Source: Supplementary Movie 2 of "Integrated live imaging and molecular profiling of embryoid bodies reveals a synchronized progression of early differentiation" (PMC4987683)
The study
The authors grow embryoid bodies (EBs), balls of mouse embryonic stem cells started from about 500 cells each in hanging drops, move them to microwells, film them live in 3D by two-photon microscopy as they differentiate, and then measure gene expression in single EBs.

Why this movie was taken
It is part of the basic description of EBs differentiating, apparently without added signalling factors (the caption mentions no treatment). The cells are E14 mouse ES cells carrying Brachyury-GFP (green), a reporter for the mesendoderm marker Brachyury. Only the GFP channel is shown, so cells without GFP are not visible. Six panels (2 rows of 3) each show a 3D view of one EB; the green wireframe boxes with axis numbers are drawn by the software and are not signal. The clock at top left gives hours after the switch to differentiation medium: 60 h in the first frame, 94 h in the last usable one (caption: 60–100 h). Imaging was every 1–2 h. Scale bar 100 µm.

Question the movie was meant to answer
How does Brachyury-GFP signal behave over time and space in each EB, and how do the six EBs compare?

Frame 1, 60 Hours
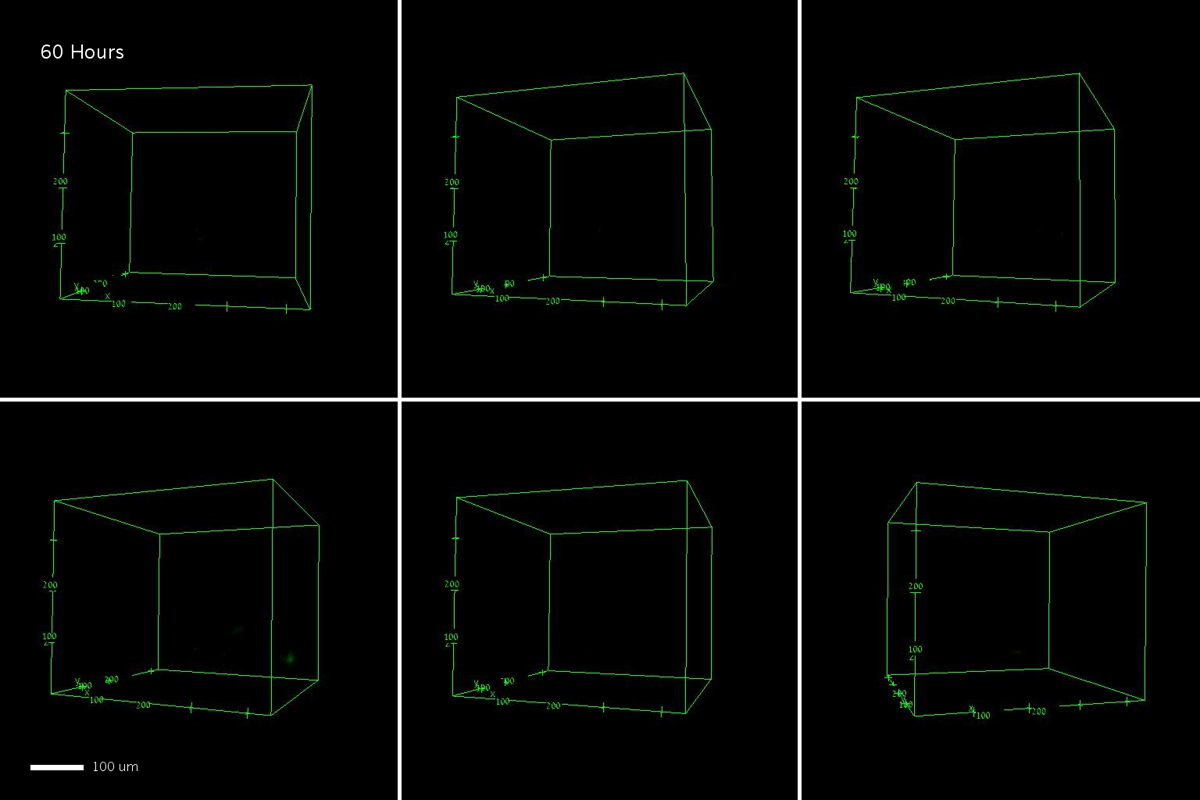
Each embryoid body is a ball of mouse ES cells, started from about 500, that is leaving pluripotency without apparent added signalling factors. From other work, such cells pass through an epiblast-like state. Wnt/β-catenin, Nodal and BMP signals, which the aggregate can make itself, then push some of them into mesendoderm, much as in the primitive streak. Brachyury, a T-box transcription factor and direct Wnt target, marks that step. GFP reports the gene's activity with a delay, because the protein must accumulate and mature, and it may persist after the gene shuts off. The movie asks when cells switch on, whether they start at one site or many, and how closely six EBs agree.

At 60 h almost no cells report Brachyury. The EBs are presumably present but unseen, since GFP-negative cells give no signal here. One EB, the first in the lower row, holds a small, dim focus, perhaps one or a few early cells; the specks elsewhere are too faint to separate from background or autofluorescent debris. Most cells are therefore probably still before mesendoderm commitment, or have begun transcription too recently for GFP to show. The lone focus hints that EBs may not start in step, but one faint spot cannot establish that.

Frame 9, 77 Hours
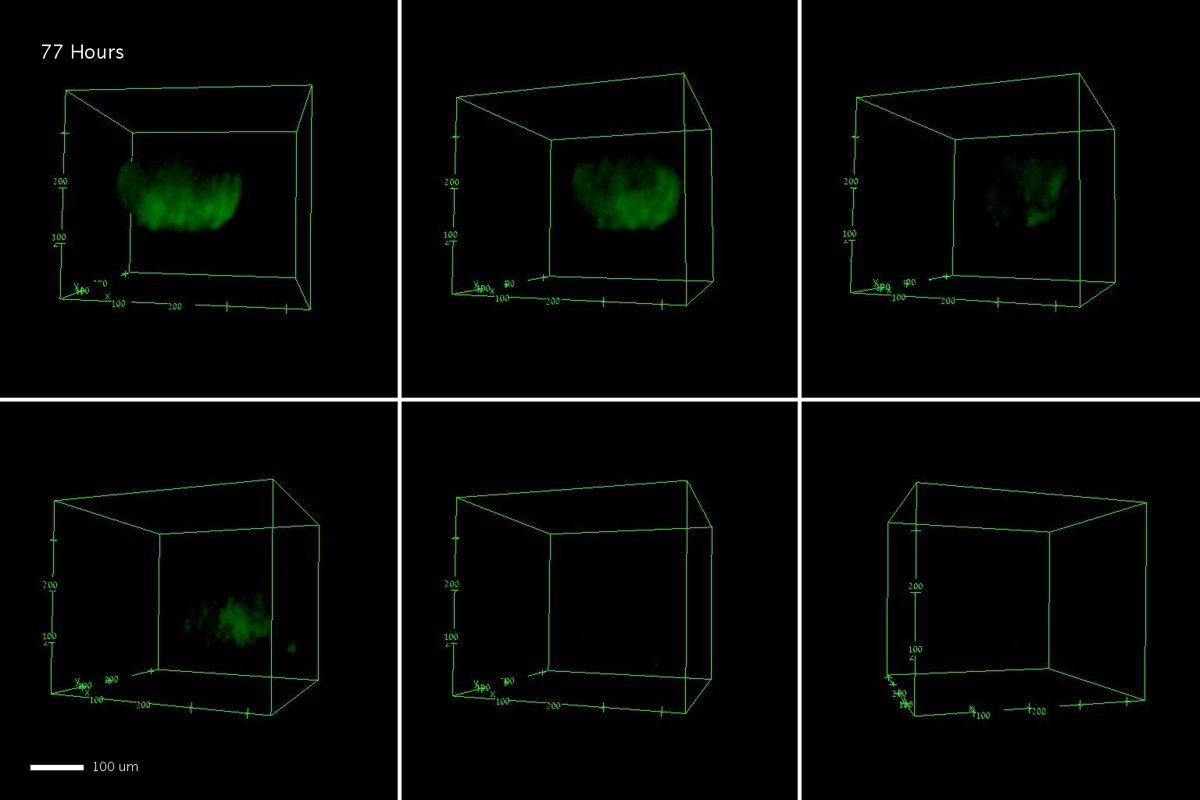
Mesendoderm commitment begins in four of the six EBs during this interval, far out of step. In the first EB a few scattered cells report Brachyury from 62 h; by 71 h many small foci line its lower side in a shallow cup about 150 µm wide, and by 77 h the signal is about 230 µm wide and has climbed most of the EB. The second follows about two hours later. The third shows its first patches at 75 h. The fourth holds faint scattered cells throughout but brightens only at 75–77 h, and the last two stay dark.

Onset at many points along one side argues against a single founder cell. The climb, roughly 10 µm per hour in the first EB, could be a relay through secreted Wnt or Nodal. It could equally be cells throughout the EB ripening together, with the lower side better detected; another EB filmed in this study also lights from below. Small differences in ligand or in exit from pluripotency might shift onset by hours, which is a guess.

The early bright focus in the fourth EB's panel lies apart from the new cluster, little changed, so it was probably a stray cell or debris.

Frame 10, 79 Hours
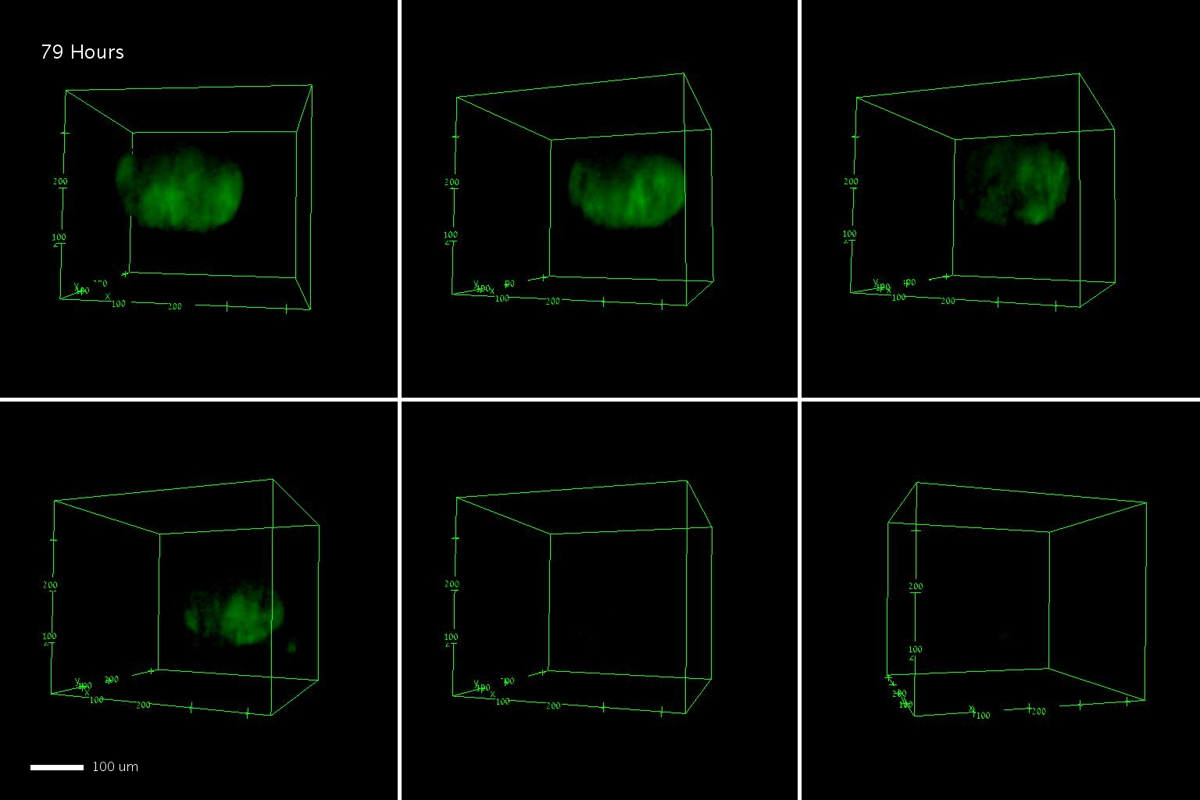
In the third EB of the upper row, many more cells now report Brachyury. At 77 h it had dim patches weighted to one side. Two hours later that side is twice as bright as the other, and a weaker, mottled signal reaches across most of the EB, about 170 µm, so its total signal has risen about fourfold. Division is too slow to explain this, and migration alone seems unlikely, so cells already in place probably crossed the detection threshold. The gradient fits activation relayed from the early side by secreted Wnt or Nodal, but also near-simultaneous onset at different rates. Scattered faint patches were already present on the far side, so a clean wave is not shown.

The first EB of the lower row is following the same course, its loose cluster becoming a fuller, still lopsided domain. The first two EBs are still climbing too, gaining roughly a third and a half in signal as their upper parts fill, so their cells continue to switch on or accumulate GFP. The last two remain essentially dark: once an EB starts, expression broadens within hours, while start times differ more widely.

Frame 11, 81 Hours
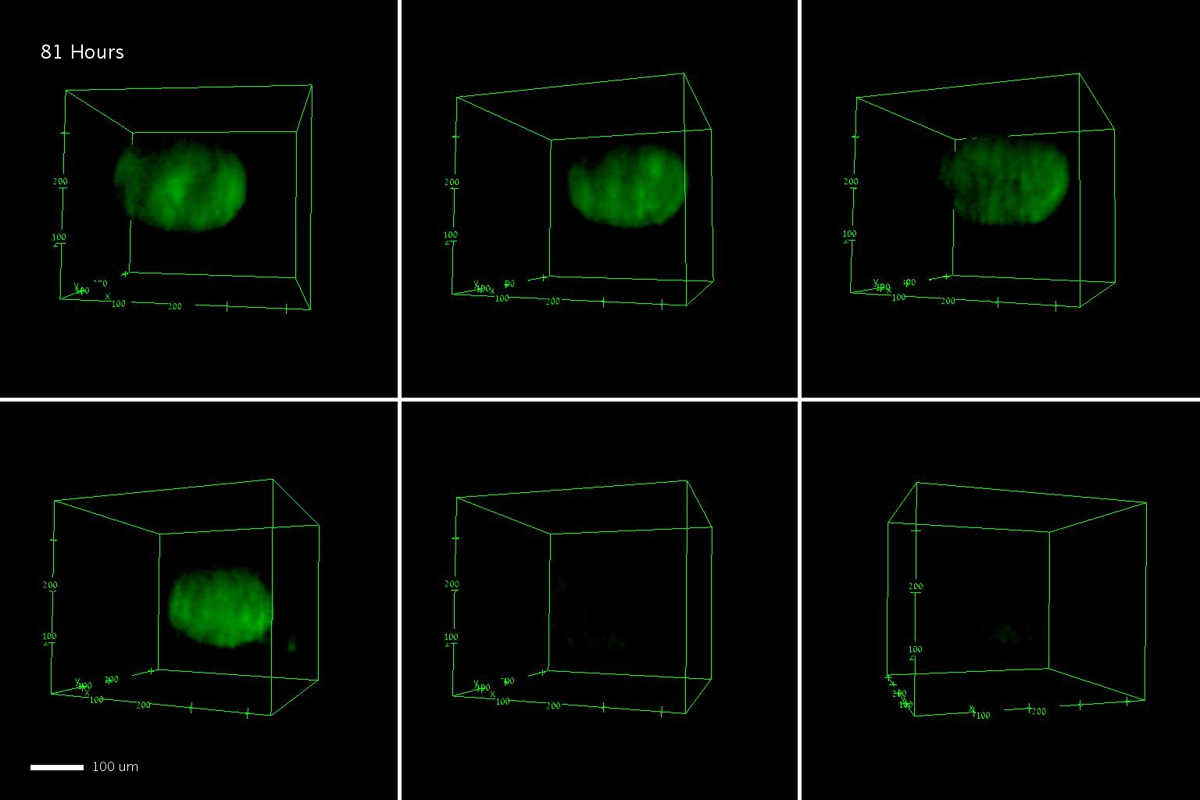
Brachyury expression now extends through nearly the whole visible volume of the first EB in the lower row, and its total signal almost triples. At 79 h it had a bright side and a patchy, dim side; two hours later the dim side has nearly caught up across about 200 µm. A relay crossing that region would have to cover tens of micrometres per hour, so its cells were more likely already transcribing the gene, with GFP then accumulating past detection. That favours staggered, near-simultaneous onset over a slow wave in this EB, though rotation could also hide a weaker side. The first EB's climb from below was slower, so EBs may not all fill in the same way.

The third upper EB is also evening out, but its early side is still about half again as bright as the other. The first two gain nearly another third in signal, so even the earliest EBs have not yet reached their maximum.

The last two EBs show faint, scattered specks, possibly their first expressing cells, though close to background. The stray focus stayed put while the lower-row EB's signal shifted, supporting its being separate from that EB.

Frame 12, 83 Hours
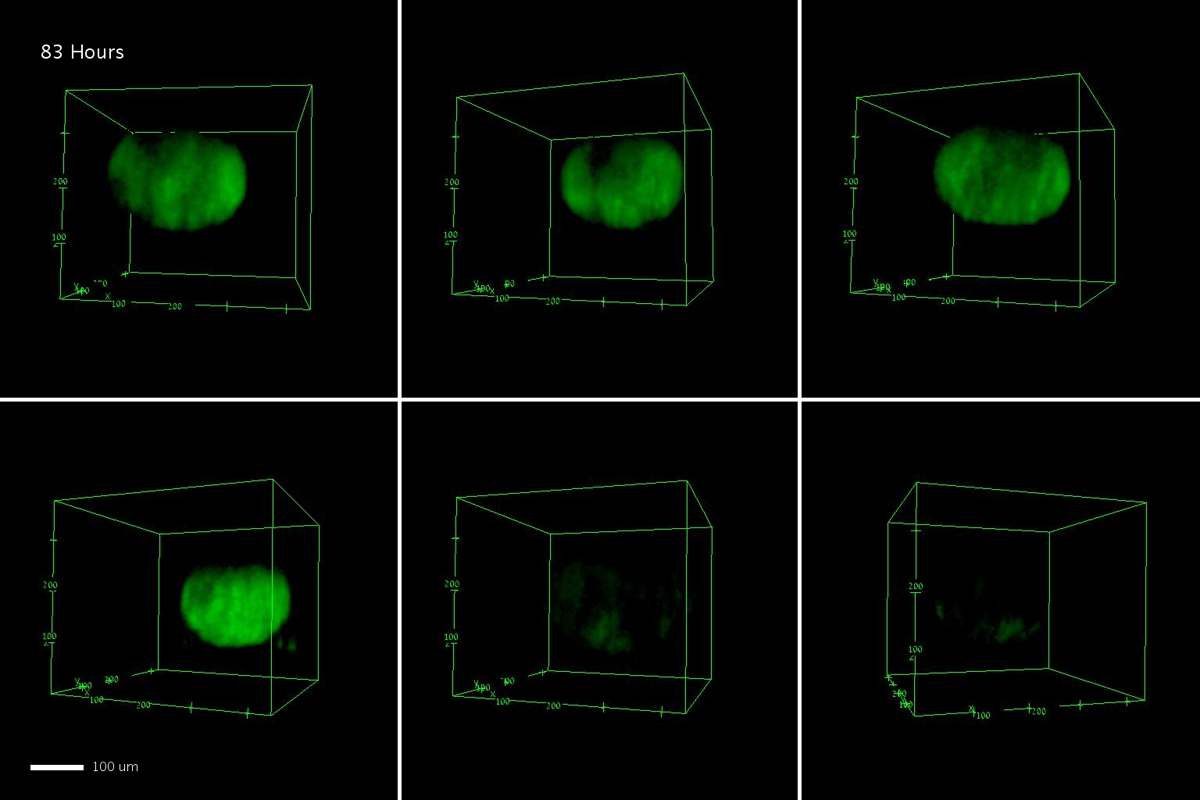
The last two EBs have now begun committing cells to mesendoderm, so the faint specks at 81 h were probably their first expressing cells. In the fifth EB, Brachyury reports from several separate patches spread over roughly 200 µm, strongest on its lower side. In the sixth, small clusters lie in a loose arc along the lower side. Patches this far apart appearing within two hours argue for onset at many sites in cells already primed, perhaps by ligand shared through the aggregate, rather than spread from a single founder. The first EB also began along its lower side; a side shared by separate EBs suggests better detection there or contact with the well more than an axis set by each EB.

The first four all brighten further. The third rises by half and is now almost even from side to side, and the fourth gains as much although already filled, so their cells are probably still accumulating GFP. The second shows a deeper dark notch on its upper side, perhaps non-expressing cells or a cavity, though rotation could expose it. All six EBs thus activate the gene, the last two about six hours behind the third and fourth and ten to twelve behind the first two.

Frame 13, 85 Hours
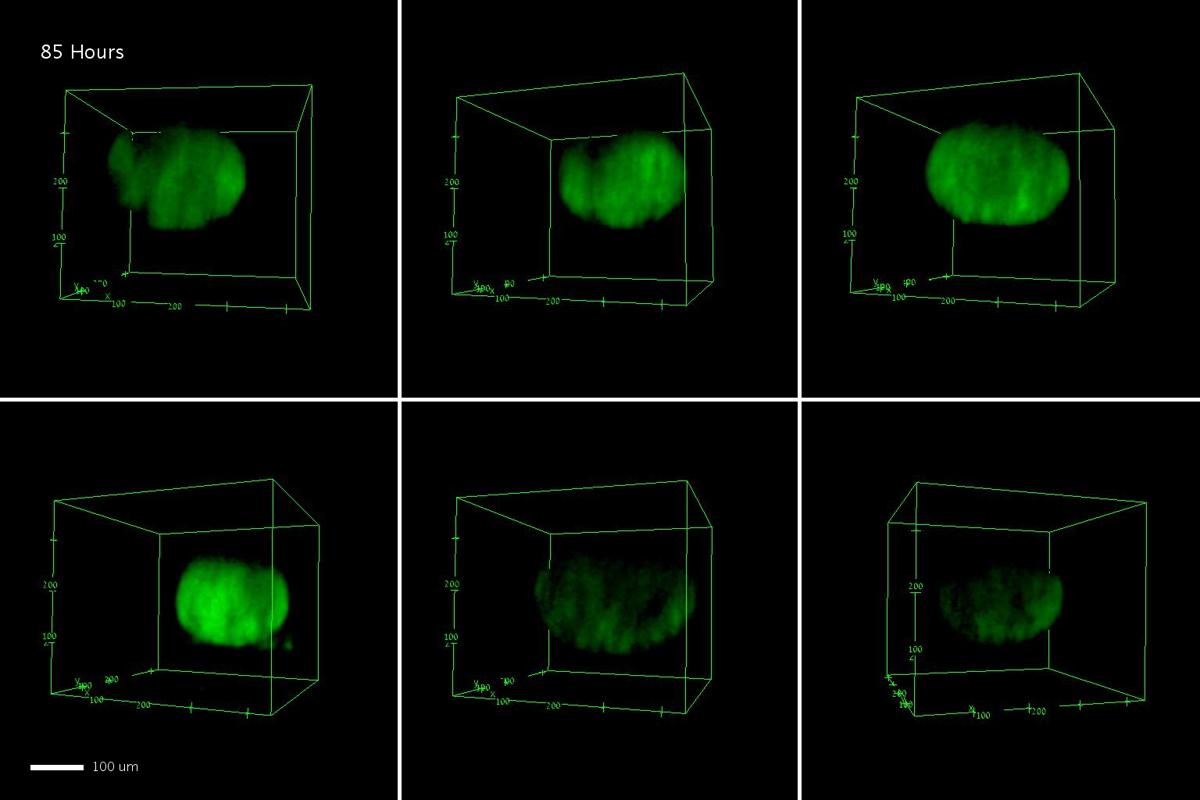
The two late EBs are now switching on Brachyury throughout their visible volume, covering in about two hours what took the first EB nearer six. In the fifth, separate patches have become a mottled signal outlining a body nearly 300 µm across; in the sixth, the lower arc has filled into a dim, rounded domain about 230 µm wide. Signal rose in many places at once, including the fifth EB's far edges, which supports widespread cells crossing detection together over spread from one founder. Both remain stronger toward the lower side, where cells may be ahead or simply better detected.

The first EB, the earliest to start, has stopped rising and is slightly dimmer, and a dark cleft sets a small lobe apart from its main mass. Some cells there may be shutting the gene off, as nascent mesoderm later does in embryos, with GFP diluting or decaying; rotation or reshaping could also explain it. The second and third EBs still gain, by about a quarter and a third. The fourth gains overall but becomes uneven, bright on one side and weaker on the other.

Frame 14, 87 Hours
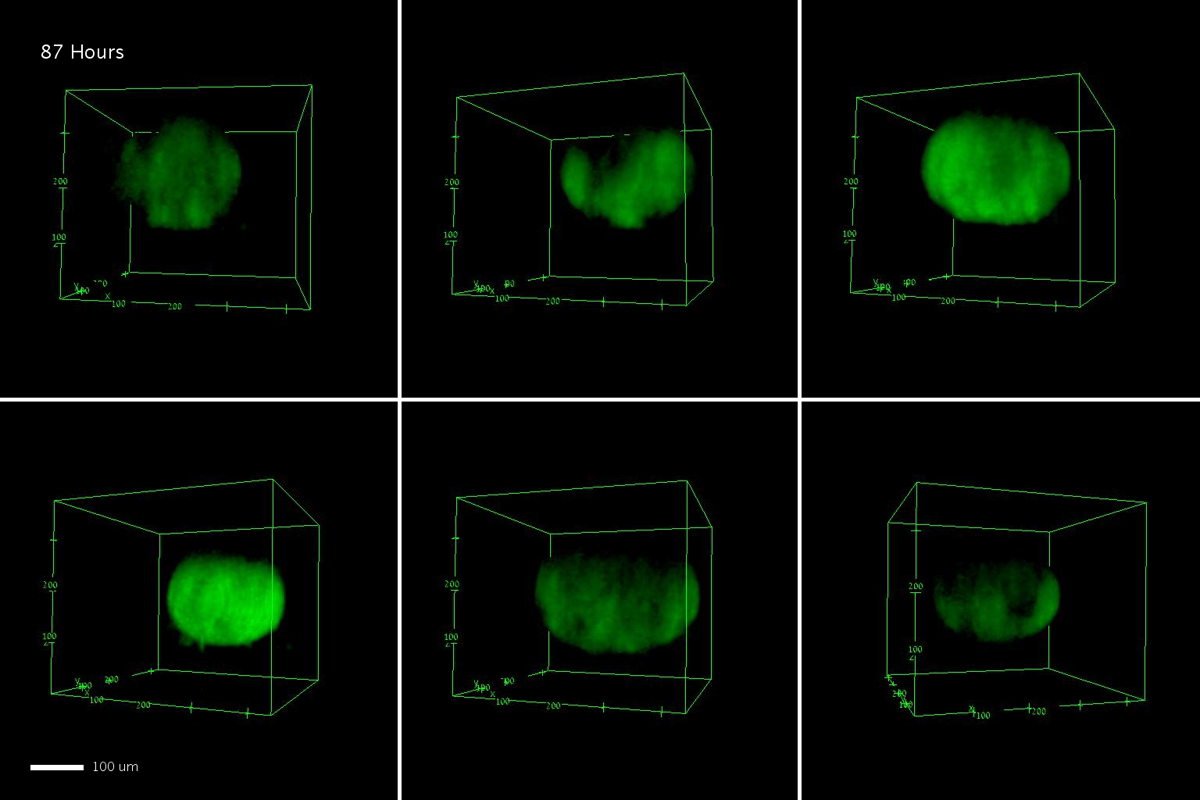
The EBs now appear to be on both sides of a Brachyury pulse: late ones are still gaining reporter while the earliest two lose it. In the fifth EB, the mottled signal merges into a nearly continuous domain and doubles as more cells accumulate GFP, and the third brightens too. The first EB loses about a quarter of its signal and its outline turns ragged, which makes loss of expression more likely than rotation alone.

The second EB, still rising at 85 h, now falls by about a fifth. Its upper notch widens into a deep gap, leaving a U-shaped domain, but the rest dims as well, so the loss is not confined to the gap. Cells may be shutting the gene off, or a cavity may be opening; two hours seems short for GFP to decay, so cell rearrangement or rotation probably contributes. The sixth EB shows a dark pocket beside a brighter rim, perhaps cells not yet expressing or a cavity.

The fourth EB's weaker side has caught up with the rest while its total keeps rising, so that unevenness was passing.

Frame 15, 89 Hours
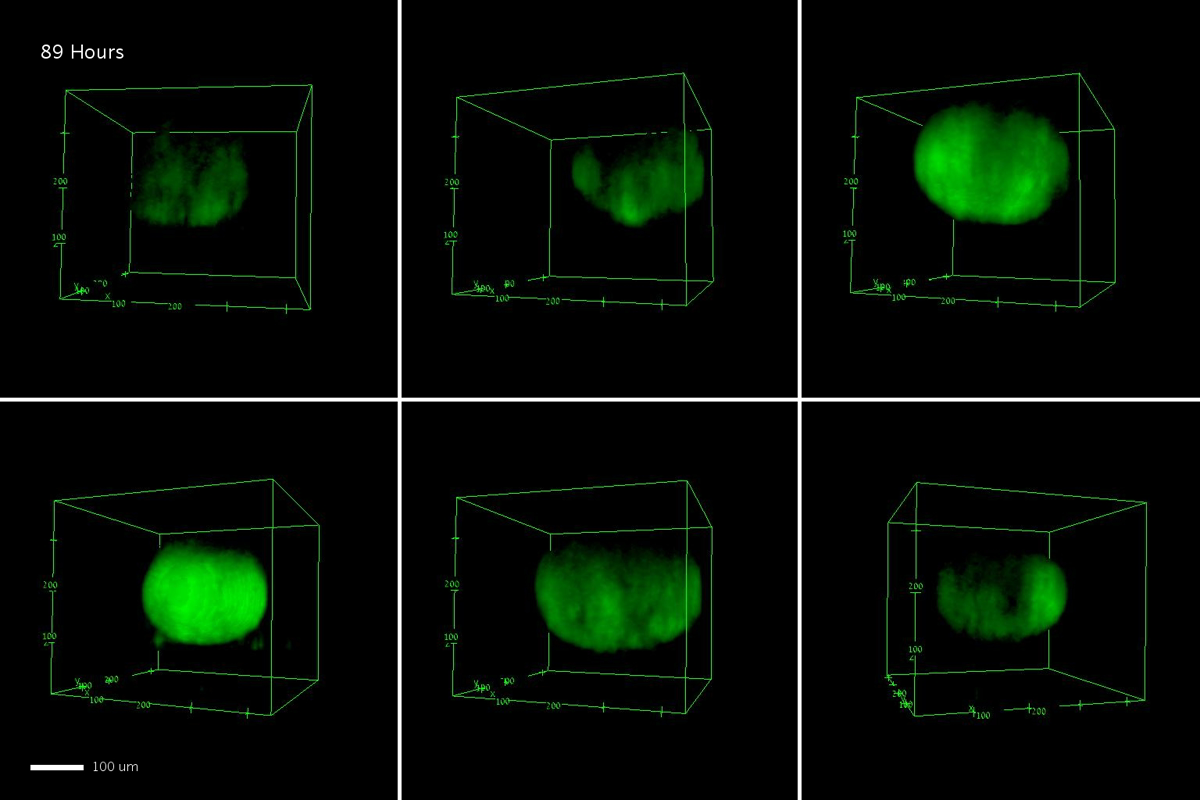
The first two EBs to express Brachyury are also the first to lose it, and both now fall steeply. The first EB has dimmed into separate patches and its small side lobe has all but vanished, leaving about half of its 85 h signal. The second EB's U-shaped domain drops by another third, so shutdown probably contributes there as well as rearrangement. The fourth EB, brightest for its area since 81 h, gains a further 30% and the late EBs still rise, which argues against bleaching across the whole experiment. Patchy loss suggests that cells leave the Brachyury state at different times; in Wnt- and Activin-treated ES-cell aggregates, individual cells likewise downregulate Brachyury after expressing it broadly (PMC4302915). GFP is often long-lived, however, so halving within four hours may also involve cell loss or poorer light penetration.

In the sixth EB, the bright rim broadens and the dark pocket narrows, favouring late-expressing cells over an enlarging cavity, though rotation is possible. The fourth EB has shifted by roughly 40 µm, a reminder that these EBs can move and turn in their wells.

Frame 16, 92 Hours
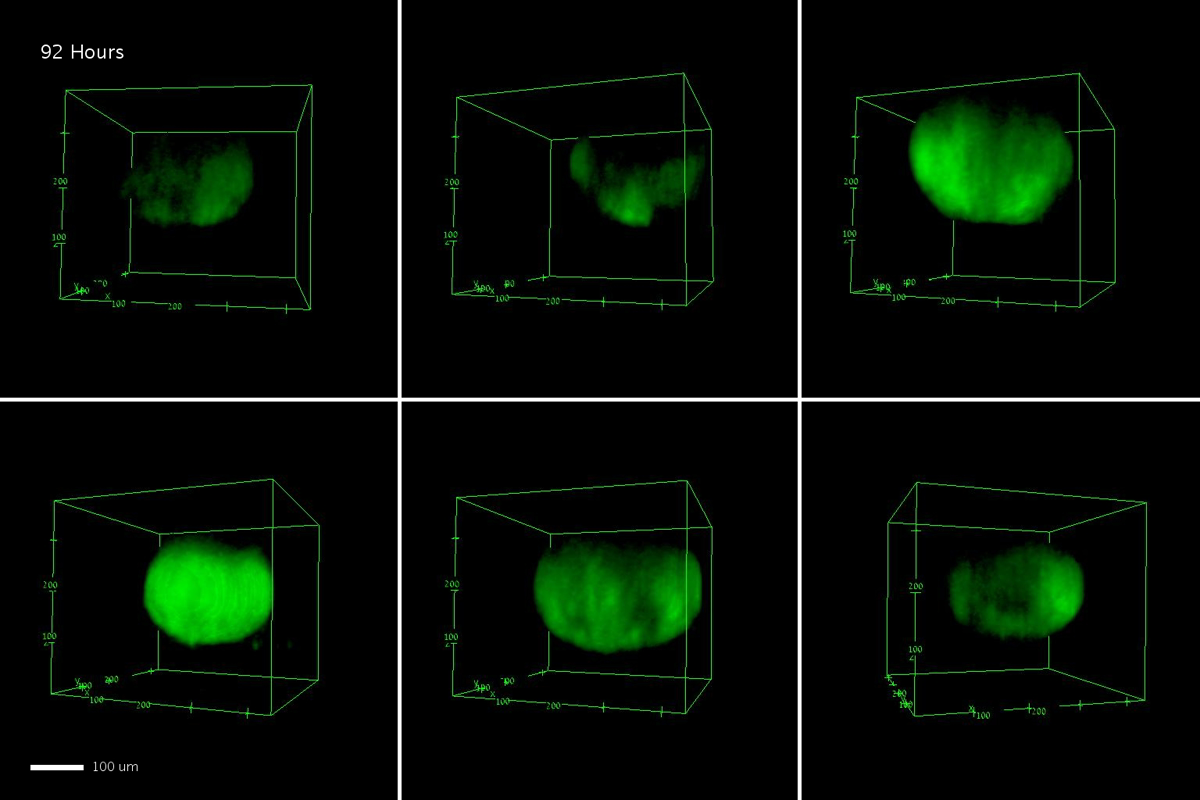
The two leading EBs now hold Brachyury reporter unevenly. In the first, one side thins to faint speckles while the opposite side brightens and holds together as a rounded domain; its total is unchanged, so cell movement or rotation may matter as much as further loss. In the second, which loses another quarter, the U-shaped domain breaks toward a bright lower patch and two weaker flanks. Cells may be leaving the state in groups, perhaps where local Wnt or Nodal falls first, though sorting could produce the same patchiness.

The third EB still brightens and enlarges slightly, with two strong sides around a dimmer band. The fourth remains strongest, gaining about a tenth. Although both were among the earlier starters, neither shows clear decline, so pulse length, not just onset, probably differs between EBs. The late fifth and sixth still gain a fifth to a quarter, so more of their cells are probably still accumulating GFP.

The sixth EB has shifted about 30 µm. Its pocket, nearly black at 89 h, is now a broader, dim interior between brighter edges. That fits late-expressing cells filling it, or a turn bringing lit cells in front.

